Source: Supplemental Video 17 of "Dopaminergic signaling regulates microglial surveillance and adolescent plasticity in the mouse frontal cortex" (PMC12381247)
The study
The authors image microglia (the brain's resident immune cells) and dopamine axons in the frontal cortex (area M2) of awake, head-fixed mice through a chronic cranial window with a two-photon microscope. They test whether microglia respond to dopamine signalling, in adolescents and adults.

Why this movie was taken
It belongs to the adult experiments (about P95). Microglia carry GFP (Cx3cr1-GFP x Th-Cre mice), shown here in greyscale; the dopamine axons, not shown in a separate colour, express ChR2-tdTomato. The mouse received the D2 receptor blocker eticlopride (1 mg/kg, i.p.) about 15 min before blue-light stimulation of the axons (one short 50 Hz train per minute for 10 min). The label reads Stim+Etic. Companion movies show other adult conditions. Single panel, 8 frames, printed clock 10 to 80 min, 10 min apart, covering the period after stimulation. Each frame is a maximum projection, probably of 30 µm depth as in the matching adolescent movies (this movie's full caption was not available). Scale bar 20 µm.

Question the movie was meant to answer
How, if at all, do adult microglia and their processes change over the period after stimulation given with eticlopride?

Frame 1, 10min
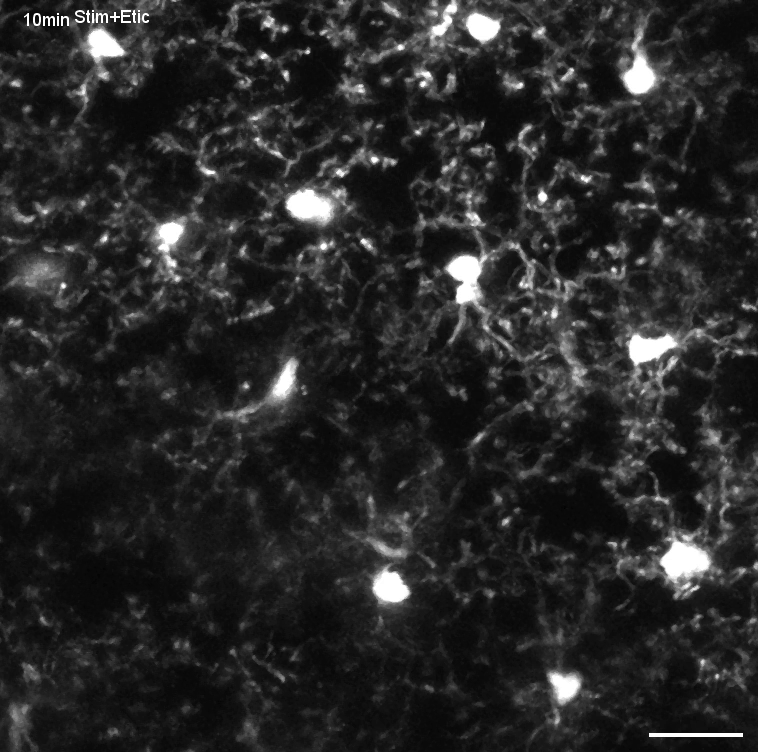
Microglia tile this patch of adult frontal cortex, each holding its soma in place while fine, branched processes sample the surrounding synapses, axons and vessels. Cx3cr1-driven GFP fills their cytoplasm, so the signal reports cell shape rather than activation. About ten brightly filled somata sit well apart, and their arbors interweave into a mesh whose dark gaps are probably unlabelled neuronal bodies and vessels. The central cell shows the plan best: thick primary branches leave a two-lobed soma, either one irregular cell or two touching or overlapping in depth, and divide into thin, curling twigs.

In other work, two kinds of process movement are separable: undirected surveillance depends on the THIK-1 potassium channel and not on P2Y12, whereas outgrowth toward damage needs ATP/ADP acting on Gi-coupled P2Y12 (PMC5783715). Noradrenaline restrains surveillance in awake mice through microglial β2 receptors (PMC10925421). D2 receptors are also Gi-coupled, so dopamine could plausibly alter process motility, directly or through neurons and astrocytes. Here the ChR2-bearing axons, not visible, have been driven while eticlopride blocks D2 receptors, testing whether any response survives without them.

At 10 min the cells look ramified and surveillant, with no swollen amoeboid forms or processes converging on one site. The mesh is fainter toward the lower left, possibly from poorer optical access. Without a pre-stimulation frame, extension or retraction cannot yet be judged.

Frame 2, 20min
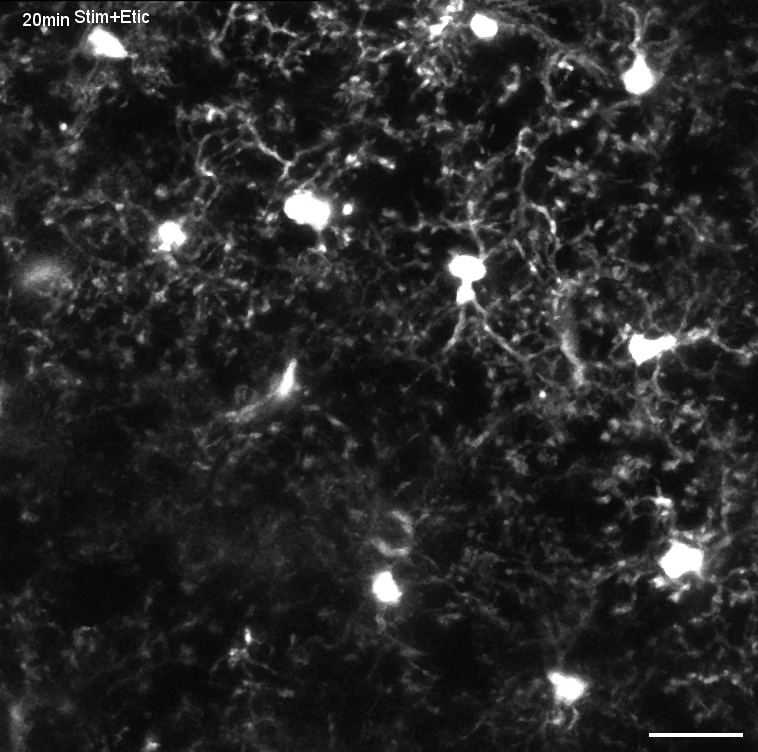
The microglia keep remodelling their fine processes while their bodies and main branches stay put, as expected of ongoing surveillance. The central cell still has both lobes of its soma and its two descending trunks, but its upper arbor is rearranged. The curled twigs above it have given way to a straighter branch bearing short side twigs, and the arching branch beside it is fainter. Such exchange over 10 min probably reflects local actin assembly and disassembly, with some tips advancing as others withdraw.

Near the lower-middle soma, a crescent-shaped process already present at 10 min keeps its place, and a segment opposite it is now brighter, so together they outline a partial ring about 8 µm across. This probably follows the edge of an unlabelled cell body or a vessel; engulfment cannot be inferred from this view.

Gains and losses are scattered across cells, with no clear net outgrowth or convergence on one site. Eticlopride therefore has not frozen motility, but this interval cannot show whether stimulation altered it. A slight shift in imaged depth could account for some apparent gains and losses.

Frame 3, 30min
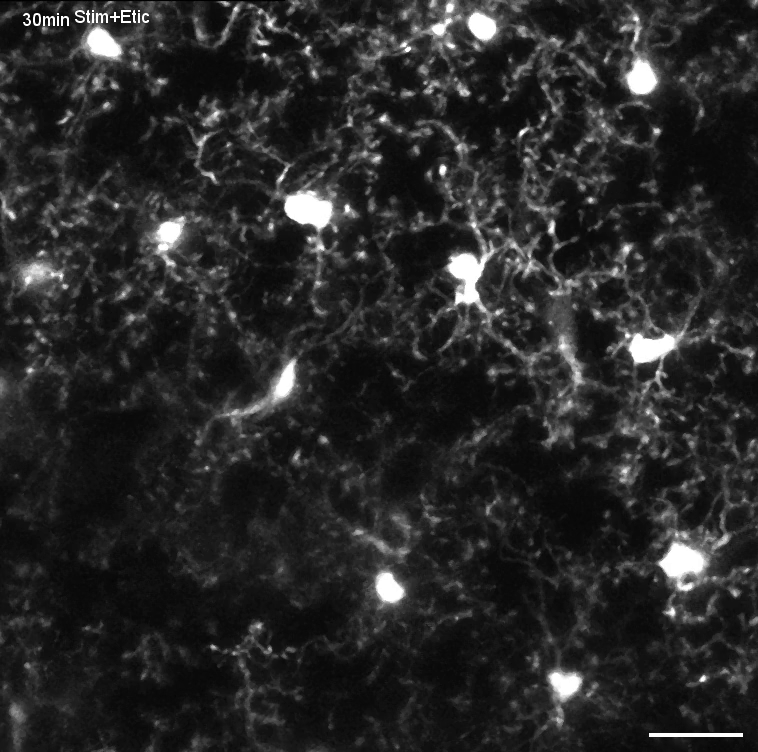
The central microglial cell keeps its two-lobed soma and paired lower trunks while the finer arbor around them changes. The branch arching from its shoulder, bright at 10 min and faint at 20 min, is strong again along the same path and forks toward the neighbour on its right, so it is more likely a lasting branch coming back into view than a new one. The crossing twigs above the soma are replaced by a branched shoot, and curved twigs appear beside the lower trunks. Fine processes probably grow and withdraw by actin turnover, while stable trunks, likely microtubule-supported, hold the territory.

Other cells change too: thin processes arc around a dark round space above the right-hand soma, probably a neuronal body, and loops appear beneath the star-shaped soma. The crescent beside the lower-middle soma keeps its place and still partly encloses the same space, as expected of processes lying along a fixed structure and not of engulfment.

Many branches, including the elongated cell's tail, look crisper together, yet the central cell's territory holds no more process signal than at 10 min. A change in depth or less brain motion therefore explains the richer look at least as well as outgrowth under D2 blockade. No somata migrate or round up.

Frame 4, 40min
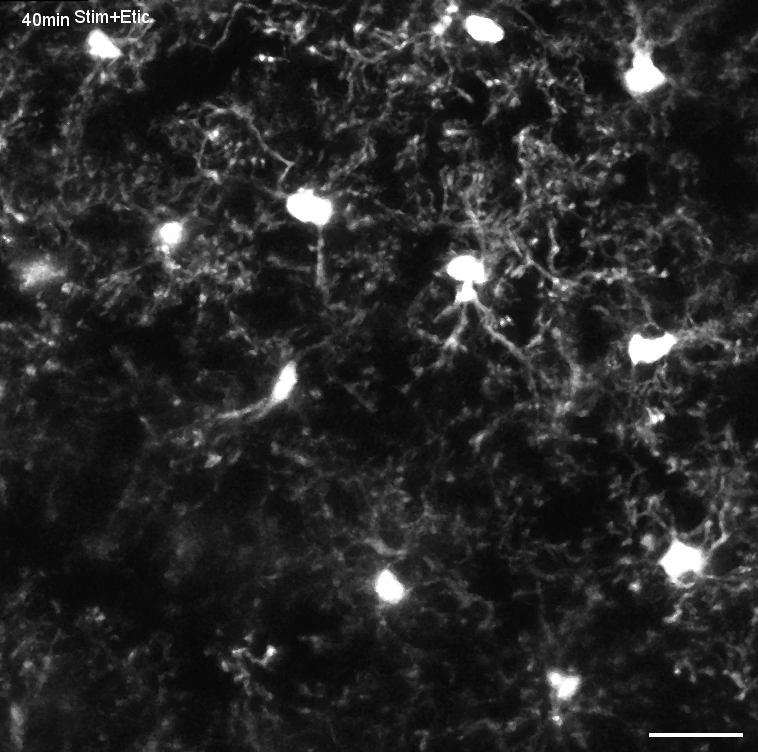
The microglia keep their somata in place while their fine arbors change again, without a shared gain or loss. Below the central cell, the curved twigs and closed loop have given way to two straighter trunks, the left ending in a small tuft. Its shoulder branch no longer joins the soma visibly, though more distal segments remain. The neighbour to its upper left now shows a more continuous descending process, while the arc around the dark space above the right-hand soma and the loops beneath the star-shaped cell are largely lost.

Local actin-driven extension and withdrawal probably explain some of these exchanges. However, the arbor above the central cell is smeared and fine detail has softened across several cells, so brain motion or a depth shift may hide intact branches. The process signal around the central cell is no lower than at 30 min, so the lost detail does not amount to withdrawal. Under D2 blockade the cells remain ramified, with no convergence or rounding, but these frames do not separate a weak dopamine response from ordinary surveillance.

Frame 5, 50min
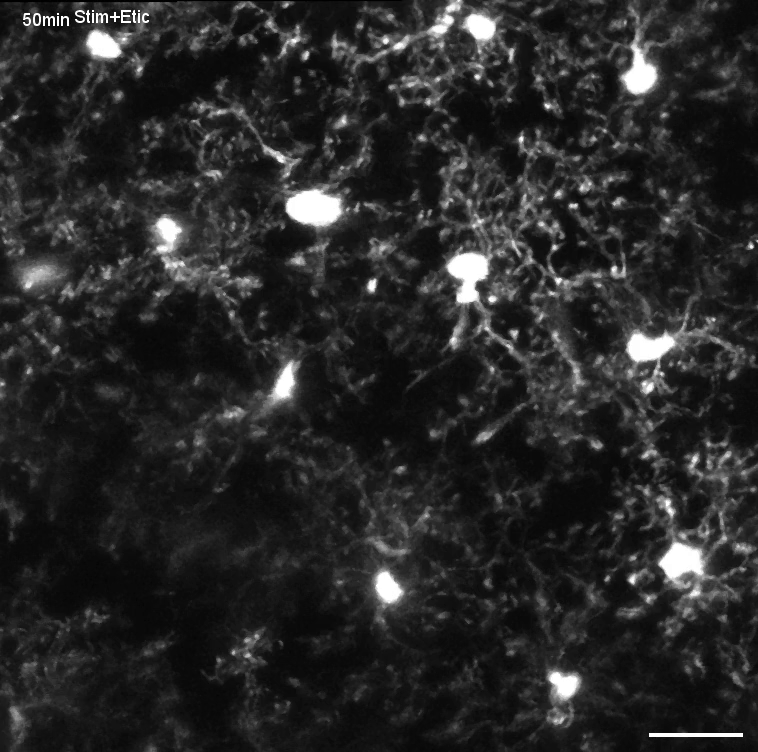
The microglia keep their somata and territories while fine branches rearrange, with gains in some arbors and losses in others. Above the central cell, the smeared arbor resolves again into a dense lattice, so at least part of the softening at 40 min was probably motion or depth rather than withdrawal. Beside it, the process that curves down to the stout side branch persists along the path it has held in earlier frames, and the side branch now meets another thin process at a hook. Below, the left trunk loses its side branches and tapers from a small swelling, which could be local retraction. The star-shaped cell shows more twigs above its soma, the clearest local gain in this interval.

The upper-left neighbour's descending process fades to a diffuse streak, and its soma looks about 2 µm wider. The elongated cell's tail fades next to the soma while a bright segment farther out stays in place. Because thick branches usually turn over slowly, and a withdrawing tail would not leave its middle behind, a local depth shift is likelier than collapse. At 50 min under D2 blockade, the cells remain ramified, without convergence or consistent net outgrowth, which still fits ordinary surveillance.

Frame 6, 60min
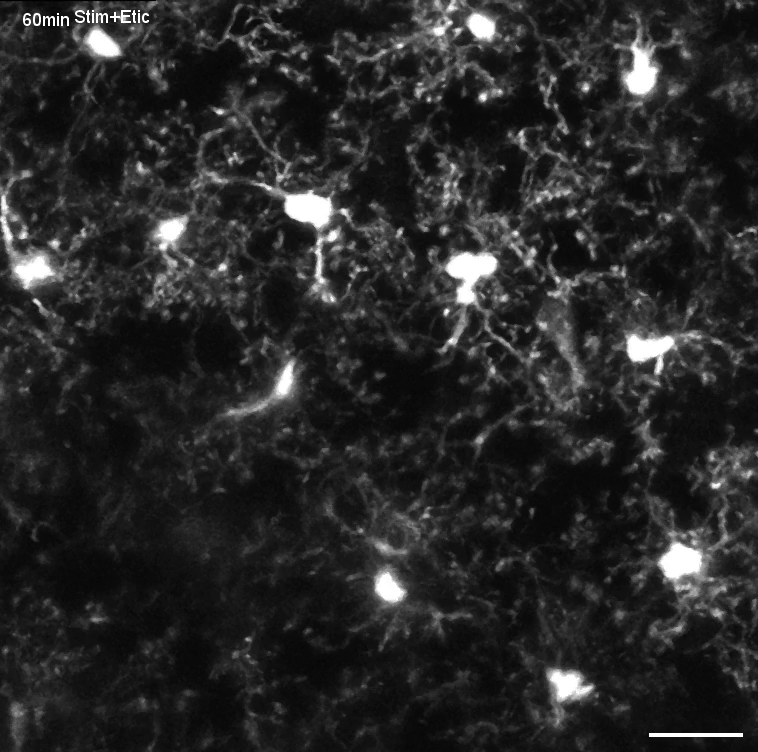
The microglia hold their territories, and several thick branches that seemed lost are intact. The elongated cell's tail is continuous again and the upper-left neighbour's descending trunk returns with it, and that neighbour also shows a long side branch leading toward twigs that were already visible beyond it. At the left edge, a blurred soma becomes a sharp cell body with a stout process, and the central soma gains a bulge on its right, becoming about 2 µm wider. One cell could extend a branch in 10 min, but so many trunks and a soma sharpening at once fits a change in imaged depth, supporting the depth explanation given at 50 min. The clearest changes cluster among these neighbouring cells while more distant ones change no more than usual, so the shift is probably local, as uneven brain movement would give.

The finer changes are mixed. The central cell's dense upper lattice is sparser and its curving side process is less continuous, while its lower trunks persist and short processes now fan out beneath the lower-middle soma. Some of this is probably actin-driven turnover, but depth could again contribute. An hour into the record, under D2 blockade, the cells remain ramified, with no shared net outgrowth, withdrawal or convergence.

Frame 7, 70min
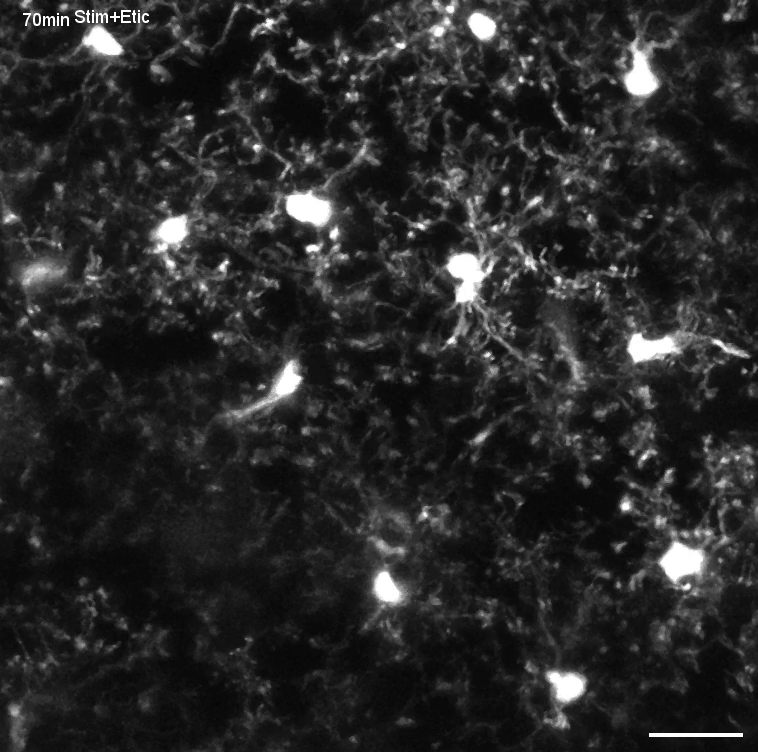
The microglia again keep their territories while their visible arbors shift in opposite directions, probably because parts of the tissue again sit at a slightly different depth, with ordinary process turnover on top. The field as a whole changes no more than in earlier intervals, so this is not a jump of the whole imaged volume. The left-edge soma that had sharpened at 60 min is a blur and its stout process is largely gone. The upper-left neighbour's descending trunk breaks into bright beads over a faint streak and its long side branch disappears, but the twigs beyond that branch remain, and a different branch shows on its opposite side. Surviving distal twigs argue against withdrawal of the whole side branch.

The central cell displays a fuller arbor, with branches rising from the soma and a spray of thin processes below, but its soma also loses its right-hand bulge. Both changes together suggest a different optical section, so this is weak evidence for outgrowth. The right-hand cell now shows a short, stout segment along its outer process, and the fan beneath the lower-middle soma has mostly faded.

With D2 receptors blocked, the cells still show no shared outgrowth, rounding or convergence; modest changes in motility remain unresolved.

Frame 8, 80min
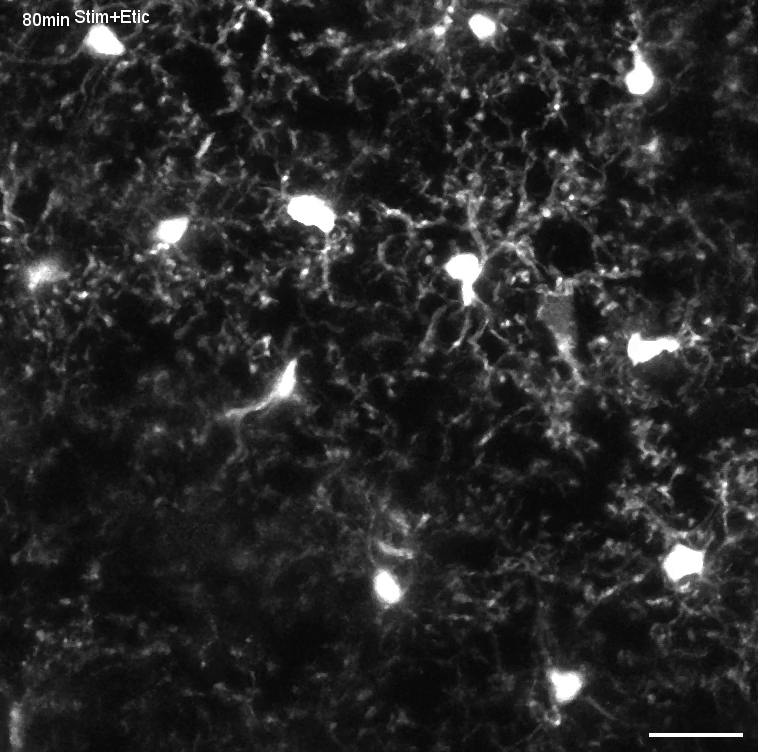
The microglia end the record as they began, ramified and in place, with different branches visible but no shared direction of change. The upper-left neighbour's descending trunk is continuous again while its opposite branch fades, and the left-edge soma brightens and sharpens part of the way back. The trunk has now come and gone repeatedly along a similar path, which suits a shifting imaged depth better than repeated collapse and regrowth.

The central cell's spray of fine processes gives way to a few separate, curving branches beneath a narrower lower lobe. Above, an upright branch, the familiar shoulder branch and a side branch toward that neighbour stand out. Thin branches rise from the star-shaped cell without a clear net gain, and the right-hand cell's stout outer segment, seen only at 70 min, is gone. The elongated cell's tail now bears a side branch. Actin-driven turnover probably contributes to the fine changes. The faint, evenly filled triangular body beside the central cell, visible on and off since the first frames, is sharply outlined here and could be a neuron, though its identity is uncertain.

Across 10 to 80 min under D2 blockade, surveillance appears to continue without sustained outgrowth, withdrawal or convergence. Without baseline or unblocked data here, this fits a blocked response but equally adult microglia that respond little over this period.

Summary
Microglia tile adult frontal cortex, holding somata and territories while fine processes sample surrounding tissue. In other work, surveillance depends on the THIK-1 channel, P2Y12 guides outgrowth toward damage (PMC5783715), and noradrenaline restrains surveillance (PMC10925421). The GFP here reports shape only. At 10 min, after axon stimulation under D2 blockade, the cells were already ramified. Fine branches then changed in every interval, with gains and losses in roughly equal measure. Branches looked richer at 30 min, but the image was also sharper, and the central cell held no more process signal than at 10 min. A dense lattice above the central cell at 50 min was sparser at 60 min. Thick branches came and went along the same paths: the elongated cell's tail was interrupted at 50 min with its outer segment still in place, then continuous at 60 min, when a left-edge soma sharpened before blurring again. Such changes fit local shifts in imaged depth better than collapse and regrowth. Real fine-process turnover probably continued underneath. At 80 min the somata remained in place, without rounding, convergence or a shared direction of change.

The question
Partly. Between 10 and 80 min, adult microglia given stimulation plus eticlopride showed no sustained outgrowth, withdrawal or soma migration. Comparing 10 with 80 min shows this best; 50 and 60 min show how depth changes can mimic branch loss and return. All frames share almost the same brightness distribution, as if equalised for display, so a modest uniform change in total process signal could be hidden. The movie cannot say whether eticlopride blocked a response, because it has no pre-stimulation frame and no unblocked condition. The authors' captions for companion adult movies report reduced surveillance during the stimulation itself, with eticlopride as well as without it, so a response may have occurred before this record begins. Adult microglia that barely respond afterwards would look the same as a blocked late response. The unstimulated and stimulated adult companions also show large branch turnover between frames 10 min apart, and the unstimulated one also shows somata drifting in and out of focus, so neither feature marks a drug effect. Measurements across mice are needed.

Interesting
1. A faint, evenly filled triangular body beside the central cell, distinct at 10 to 30 min and again at 60 and 80 min, has microglial processes along its edges. It could be a neuron with somatic microglial contacts, visible through autofluorescence; bleed-through from dopamine axons would not be expected to fill a cortical cell body. Low to moderate confidence; test with spectral imaging, NeuN staining and P2Y12 labelling.

2. The elongated cell keeps its spindle-like soma and one-sided tail in most frames. It could be a vessel-associated microglial cell or perivascular macrophage, since many perivascular macrophages also express CX3CR1 (PMC9712536). Low confidence; test with a vessel dye, then CD206 and P2Y12 staining.

3. The central soma is two-lobed, and gains a right-hand bulge at 60 min that is gone by 70 min. It could be closely apposed cells, perhaps after division, or one irregular cell cut at different depths. Low confidence, and the bulge is probably depth-related, since the upper-left neighbour's soma widens as briefly at 50 min; test with the full z-stack, a nuclear label and EdU.

